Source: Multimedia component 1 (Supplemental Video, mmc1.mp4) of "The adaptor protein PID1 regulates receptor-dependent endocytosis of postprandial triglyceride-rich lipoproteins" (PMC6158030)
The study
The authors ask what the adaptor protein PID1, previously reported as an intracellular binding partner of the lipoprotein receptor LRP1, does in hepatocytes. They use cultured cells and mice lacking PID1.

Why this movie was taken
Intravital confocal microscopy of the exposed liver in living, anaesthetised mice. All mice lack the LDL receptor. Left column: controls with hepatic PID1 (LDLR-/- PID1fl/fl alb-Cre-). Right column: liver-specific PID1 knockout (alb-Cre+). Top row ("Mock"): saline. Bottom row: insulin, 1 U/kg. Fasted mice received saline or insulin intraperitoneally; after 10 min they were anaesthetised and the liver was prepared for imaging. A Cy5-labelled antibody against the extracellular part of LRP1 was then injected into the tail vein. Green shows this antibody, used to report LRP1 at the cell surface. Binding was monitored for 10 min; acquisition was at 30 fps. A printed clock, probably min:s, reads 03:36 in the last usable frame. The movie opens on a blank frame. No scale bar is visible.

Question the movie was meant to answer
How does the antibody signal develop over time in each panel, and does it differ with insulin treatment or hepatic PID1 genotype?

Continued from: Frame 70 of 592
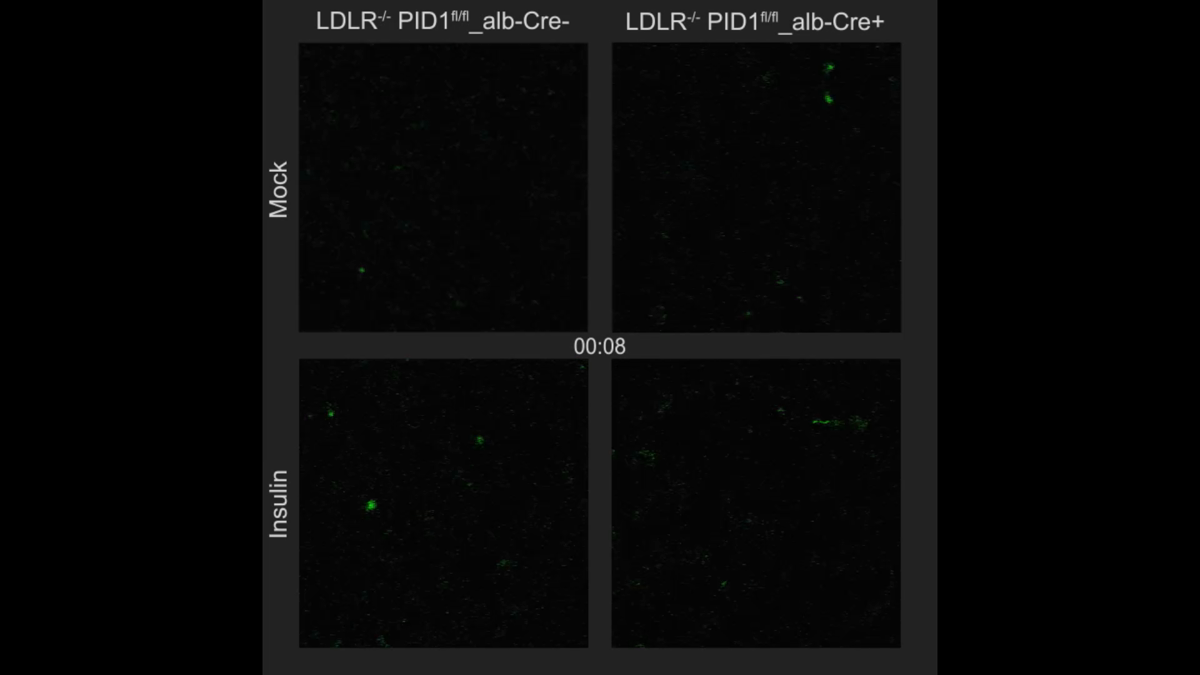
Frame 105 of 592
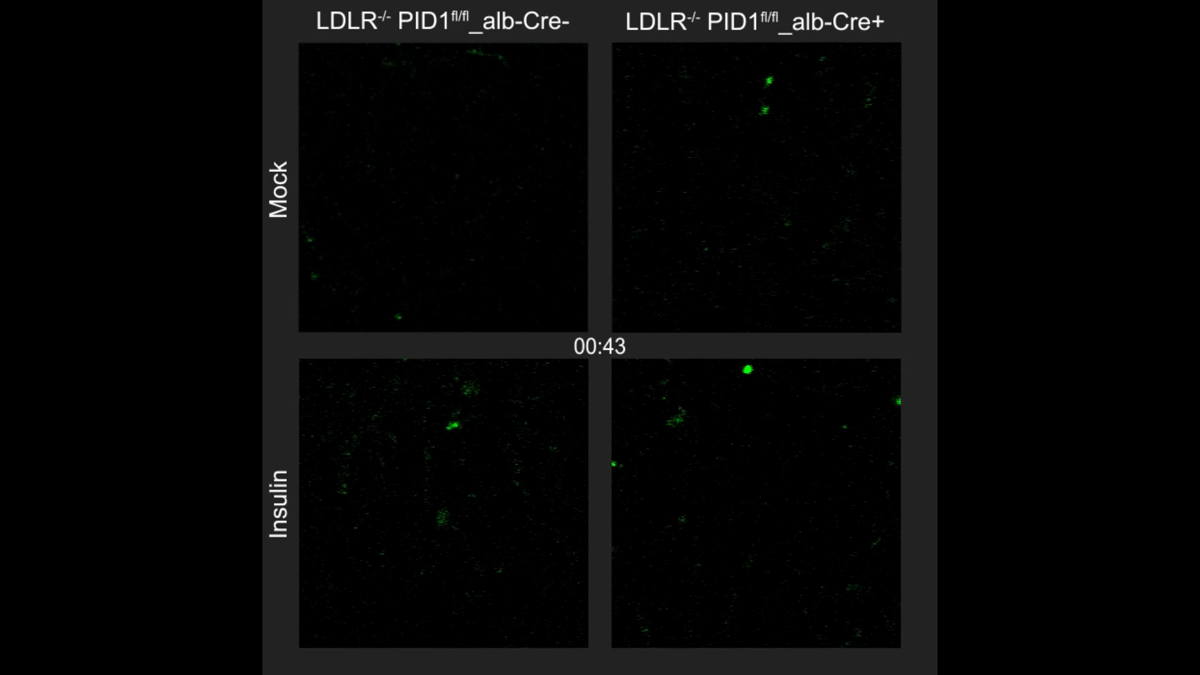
Through 00:43, the hepatocytes in all four livers still show no sustained antibody labelling. Faint speckle forms loose tracks in the insulin-treated control at 00:43, as early antibody along sinusoids might, but similar loose tracks crossed the saline knockout at 00:38 and 00:40 and went again. They are therefore not specific to insulin, and more likely reflect weak endogenous fluorescence or noise in whichever tissue plane is in view.

The bright spots behave as fixed parts of moving tissue. At 00:31 the saline knockout's close pair slides partly out of the field, while bodies near the opposite edge move by the same amount and stay in view; the pair is back a second later. The insulin-treated control's trio recurs from 00:08 to 00:42, and the saline control's faint patches at 00:14 reappear together, displaced, at 00:25 and 00:31. Breathing probably drives these excursions across a large part of the field, with slower drift added.

Circulating antibody would normally reach sinusoids within seconds, so either injection came after clock zero or early signal is below detection. Neither possibility yet distinguishes LRP1 exposure by genotype.

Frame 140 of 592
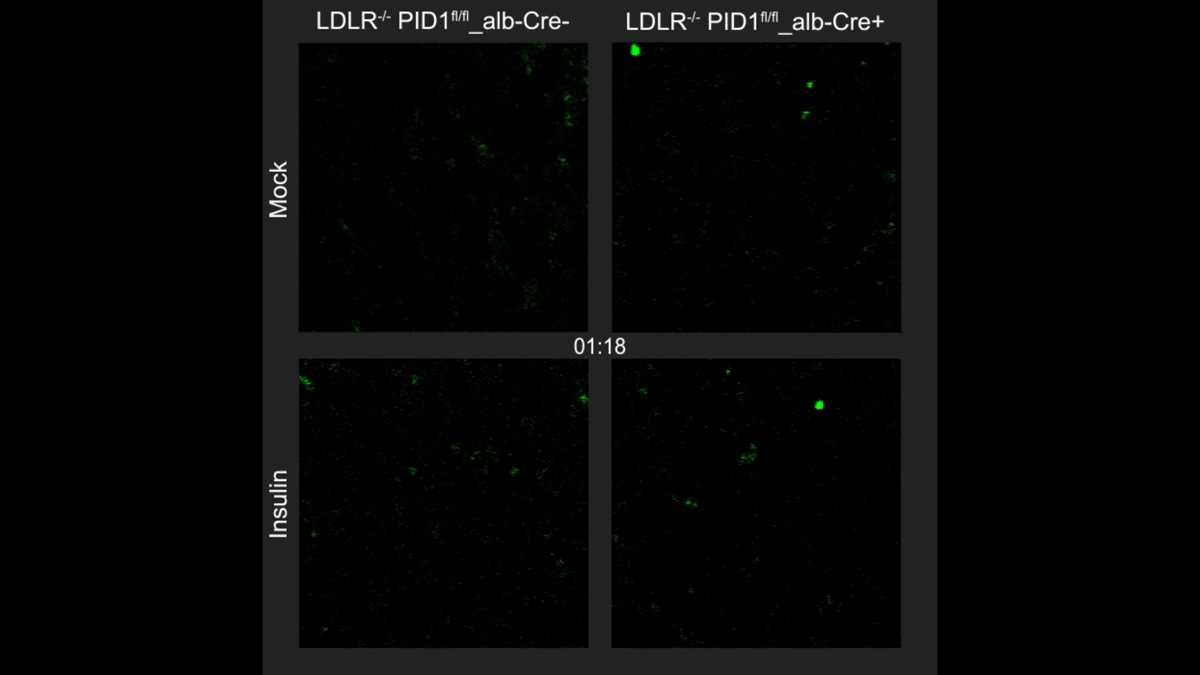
The liver is sliding sideways with breathing or other body movement, while its hepatocytes still show no lasting antibody label by 01:18. In the saline knockout, the close pair and a brighter body appear together at 00:49 and again at 01:18 with the same spacing; at 00:55 and 01:06 the body has moved inward and the pair has left the field, and at 00:52 the pair is in view without the body. Much of the alternation is thus one landscape moving in its own plane across a large part of the field.

A faint curved chain in that liver returns beside the body at 00:55 and 01:06, so it is fixed tissue, perhaps a sinusoid border or autofluorescent cells. The insulin-treated control's tracks have not persisted, while the saline control now has similar loose tracks. That weakens an insulin interpretation, and with no steady gain in recurring structures, LRP1 exposure still cannot be compared.

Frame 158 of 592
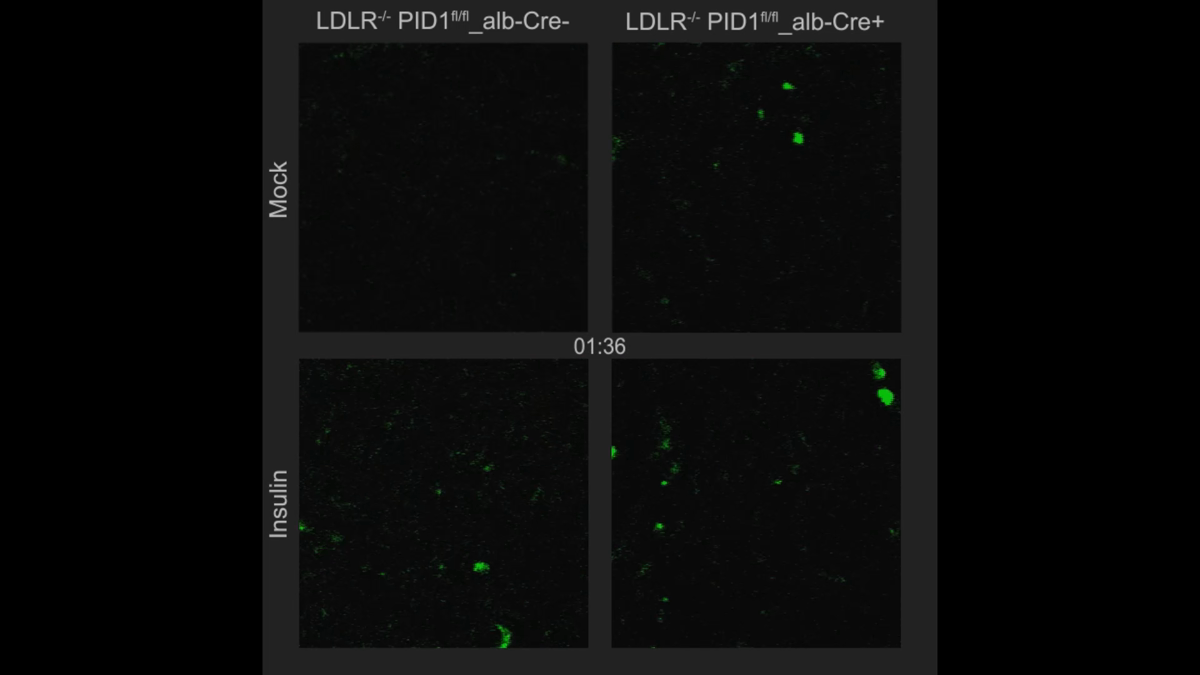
The livers are still being carried back and forth by body movement, probably breathing, with no antibody binding building up along hepatocyte borders. In the saline knockout, the close pair and the trio that replaces it at 01:30 are neighbours: they are in view together at 01:25, 01:28 and 01:33, with unchanged spacing. In the insulin-treated knockout, the large body and chain at 01:24 return together at the field's edge by 01:36, and fainter patches from 01:21 are still recognisable at 01:30. This argues against new binding as the source of the sudden brightening. The insulin-treated control's spot and crescent, new at 01:27, slide together to one side by 01:28, leave the field and return at 01:36; the crescent could be a Kupffer or other sinusoid-lining cell.

The saline control's tracks vanish by 01:21, leaving a faint recurring arc. The whole picture dims from about 01:31, so dimming now is an edited fade, not antibody loss. No insulin or PID1 effect on LRP1 can yet be read.

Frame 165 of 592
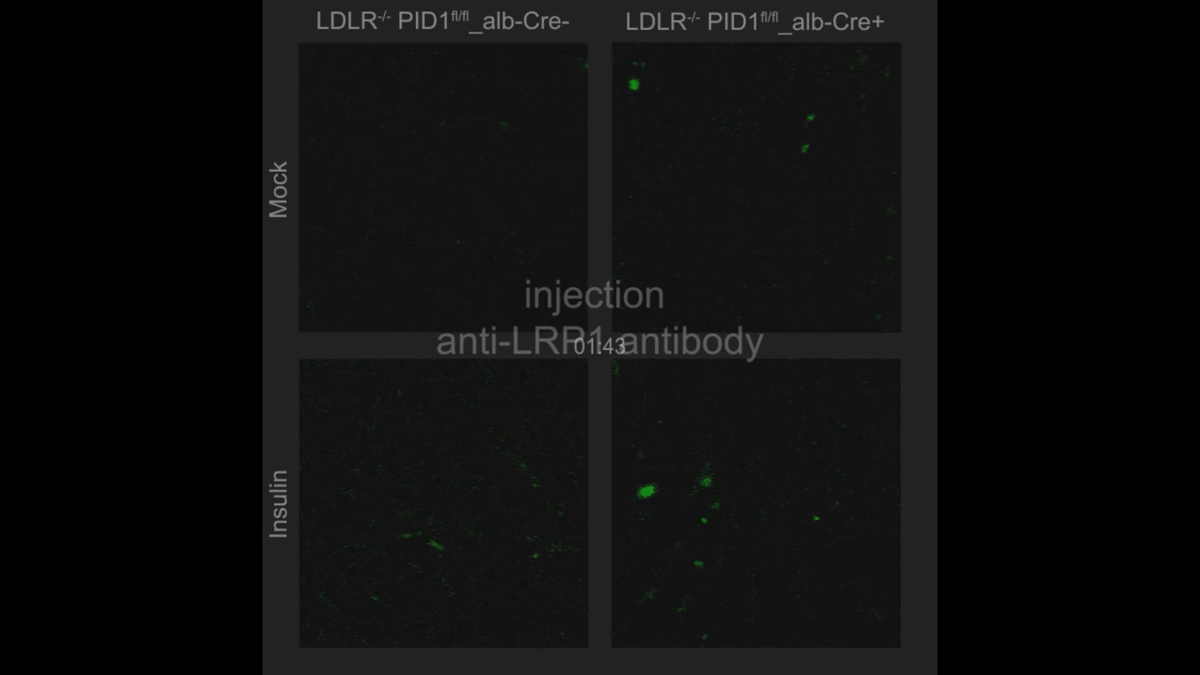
The four livers now appear to have been in their antibody-free state all along: a second injection title fades in from about clock 01:41, so the preceding recording is most likely the pre-injection baseline. This corrects my earlier suggestions that early Cy5 delivery or Kupffer capture of antibody explained any of the signal. The spots are better read as endogenous fluorescence, probably lipofuscin or other pigment in hepatocytes or Kupffer cells.

Their behaviour fits that reading. In the insulin-treated knockout, a column of spots, a separate spot and the large body at the field's edge at 01:36 reappear together at 01:43, shifted by nearly the same amount, as fixed parts of moving tissue would be. The saline knockout's body and close pair likewise return after a brief absence at 01:42.

Because this background already differs between mice, LRP1 binding should be judged as each liver's rise above its own baseline. The current dimming is the edited fade.

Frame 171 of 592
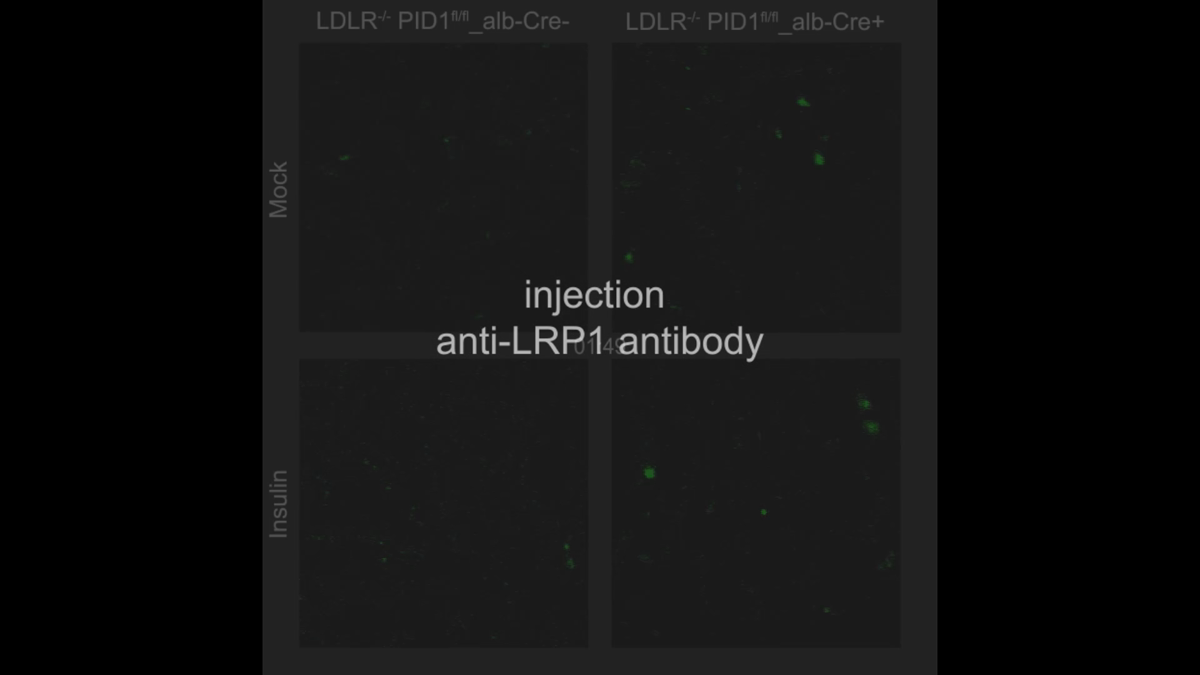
The livers are still moving as tissue, with no hepatocyte border or sinusoid gaining lasting antibody label up to clock 01:49. In the insulin-treated knockout, an upper pair of spots, a body and a separate small spot drift together by small steps from 01:46, keeping their spacing. Two spots below the body drift with them but almost disappear at 01:49 while their neighbours remain, so the tissue probably also tilts or shifts slightly in depth. The saline knockout swings further: its large body, with two smaller companions, moves more than half the field between 01:47 and 01:48, so the close pair beside it leaves view and returns. The alternation is one landscape sliding with each breath, not two sets of cells.

The saline control's few faint spots at 01:49 appear in only one frame and are not binding. The title announces injection but does not time it in each mouse, and the overall dimming is the edited fade, so LRP1 exposure still cannot be compared by insulin or PID1 genotype.

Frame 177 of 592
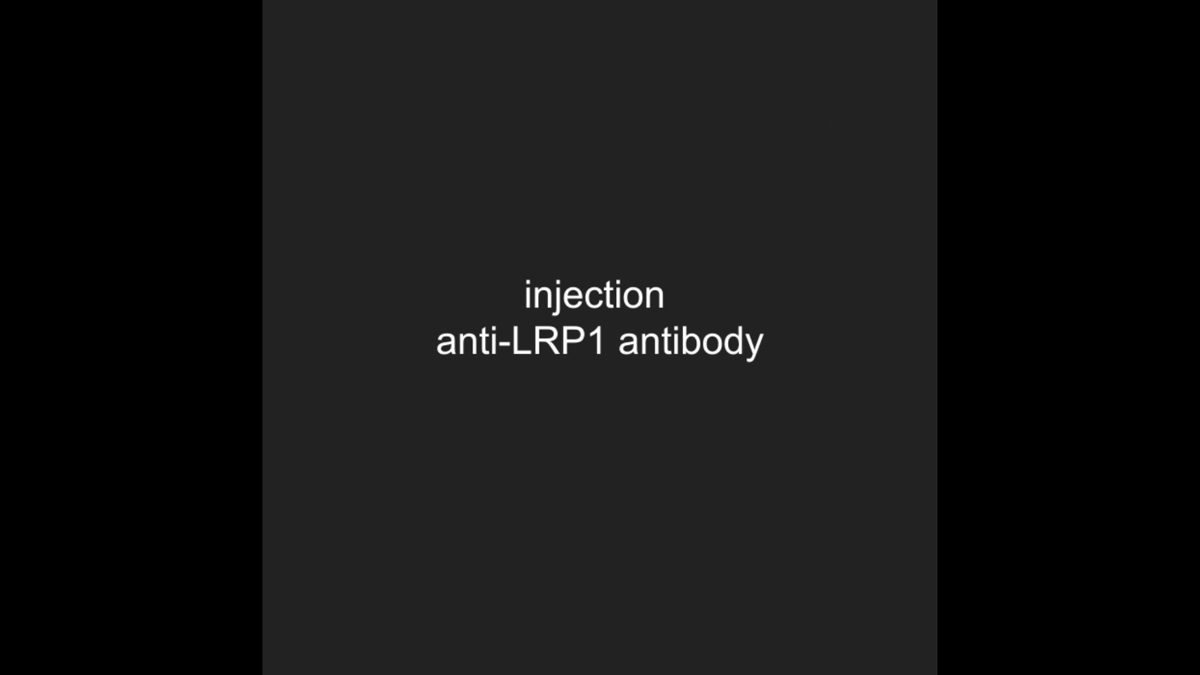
The four livers reach the end of what is probably their pre-injection record, clock 01:54, without hepatocyte borders or sinusoids becoming labelled in either genotype, with or without insulin. The tissue is still sliding. In the insulin-treated knockout, an upper pair of spots leaves at one edge from 01:50 as an oval body enters at the opposite edge beside the existing round one. Those two barely move from 01:51 to 01:53, then jump together at 01:54 with their spacing kept. That supports fixed autofluorescent material in moving liver, and the final disappearance is the edited fade.

The title now stands alone, so the recording may be cut here. If so, the antibody's first pass through the sinusoids, and perhaps its earliest binding, could be missing. When tissue returns, signal already present would show LRP1 labelling or antibody in the blood, but not how fast it arose.

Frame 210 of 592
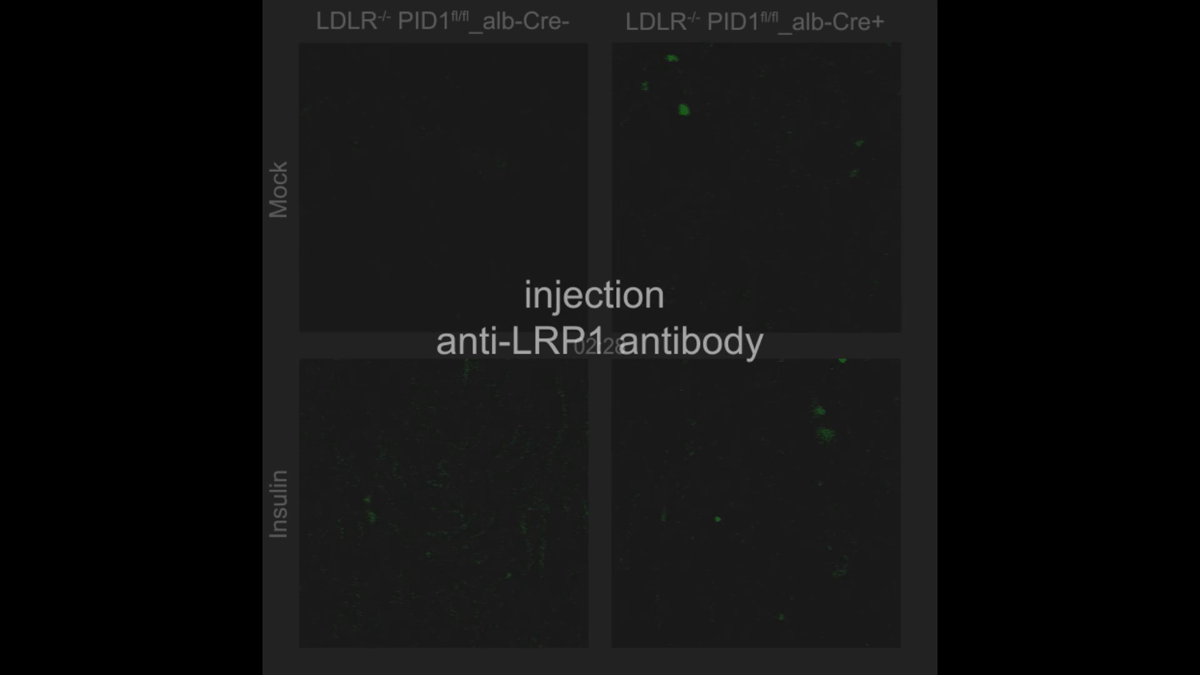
The insulin-treated control may be starting to show antibody along its sinusoids: by clock 02:28 fine, broken strands cross its field, several running roughly parallel, as labelled hepatocyte faces or plasma antibody would. Similar tracks came and went at 00:43, however, before the probable injection, so only persistence and further gain would make this LRP1 binding. The saline control stays nearly dark, and neither knockout shows a comparable network, but the edited fade-in is unfinished and could hide weak label.

The knockouts' bright bodies are still background in moving tissue. Three in the saline knockout shift together with unchanged spacing from the first faint view to 02:28, as does a pair entering from the insulin-treated knockout's edge.

This corrects my suggestion of a cut: the clock kept its pace behind the title, so about half a minute went unseen, possibly including antibody arrival. One uncertain frame cannot establish an insulin or PID1 effect.

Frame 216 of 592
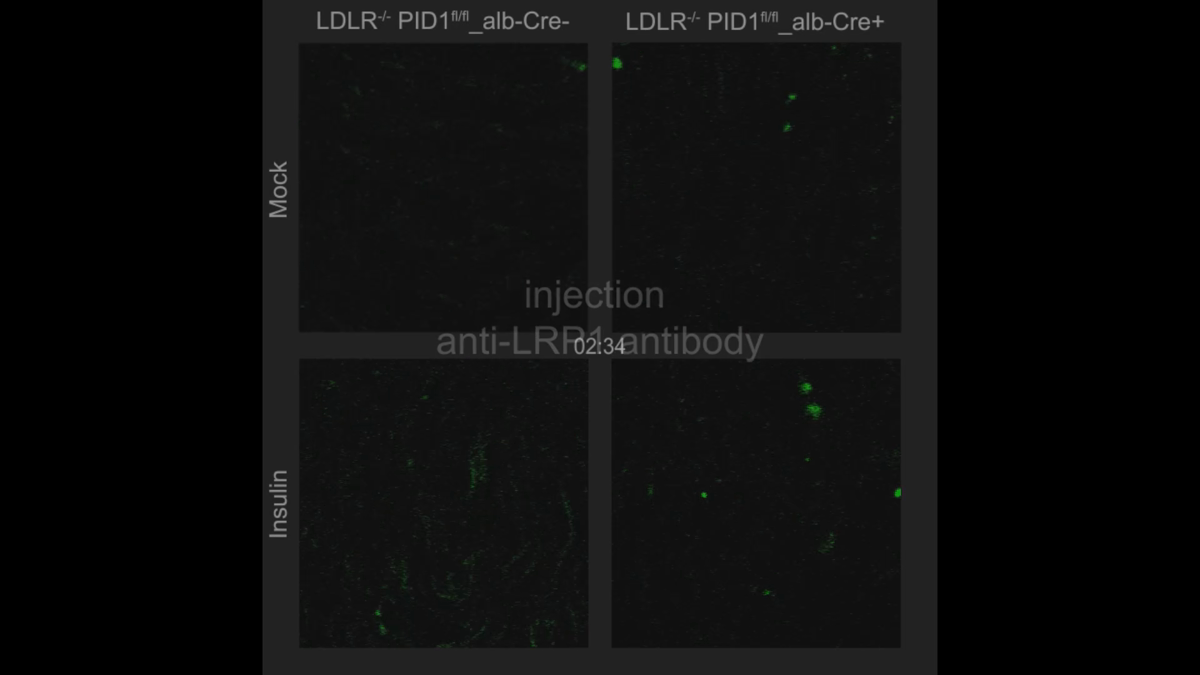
In the insulin-treated control, the fine strands now look like real liver architecture, perhaps sinusoid borders beginning to carry antibody. Between clock 02:28 and 02:34, a close pair of spots, a strand near mid-field and a curved strand at the side return with a similar displacement, as fixed parts of one moving tissue would. Strands also appear in most of the seconds between, more consistently than the brief tracks at 00:43. They nearly fade out at 02:32 and 02:33, however, and their final brightening coincides with the edited fade-in, so a steady gain in bound antibody is not yet shown. Weak autofluorescence or plasma antibody could look the same.

The saline control remains almost dark, and neither knockout shows a lasting strand network. Their bright bodies are still background: in both, spot groups leave and return with spacing kept. An insulin effect that needs hepatic PID1 would fit, but so would differences in injection timing, blood delivery or optical plane.

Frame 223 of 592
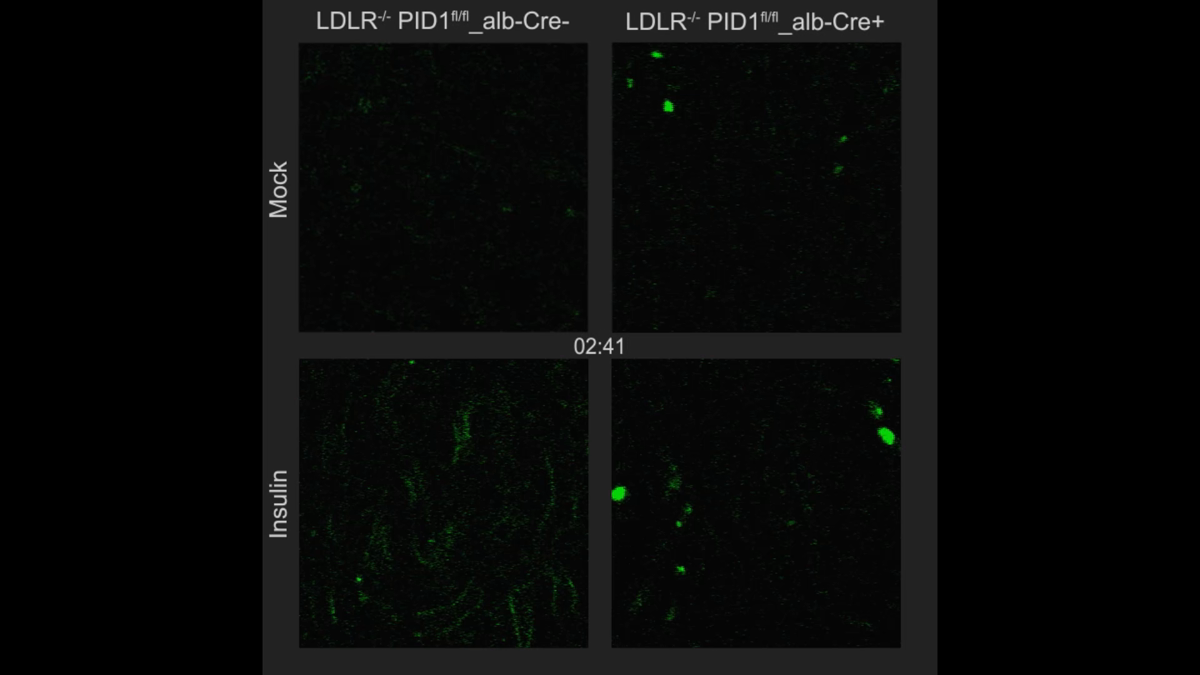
The insulin-treated control's liver now probably carries antibody along its sinusoids. At clock 02:41 its strand network is clearer than the loose tracks at 00:43. The mid-field strand, curved side strand and close pair of spots from 02:34 all return with nearly the same displacement, marking fixed tissue. The network thins at 02:35 and again at 02:38–02:39 but comes back within one or two seconds, so the near-loss at 02:32–02:33 was probably movement too. A few strands run side by side, as opposite walls of a sinusoid might.

Part of the brightening is the edited fade-in, yet the other panels shared it without gaining a comparable network. The saline control shows only faint patches, although at 02:38 they trace a broken arc and may be a first trace of label there. In both knockouts, bright bodies and smaller spots shift together, consistent with moving background.

This is compatible with insulin exposing hepatocyte LRP1 in a PID1-dependent way, but plasma antibody, delivery timing or focal plane could still explain it.

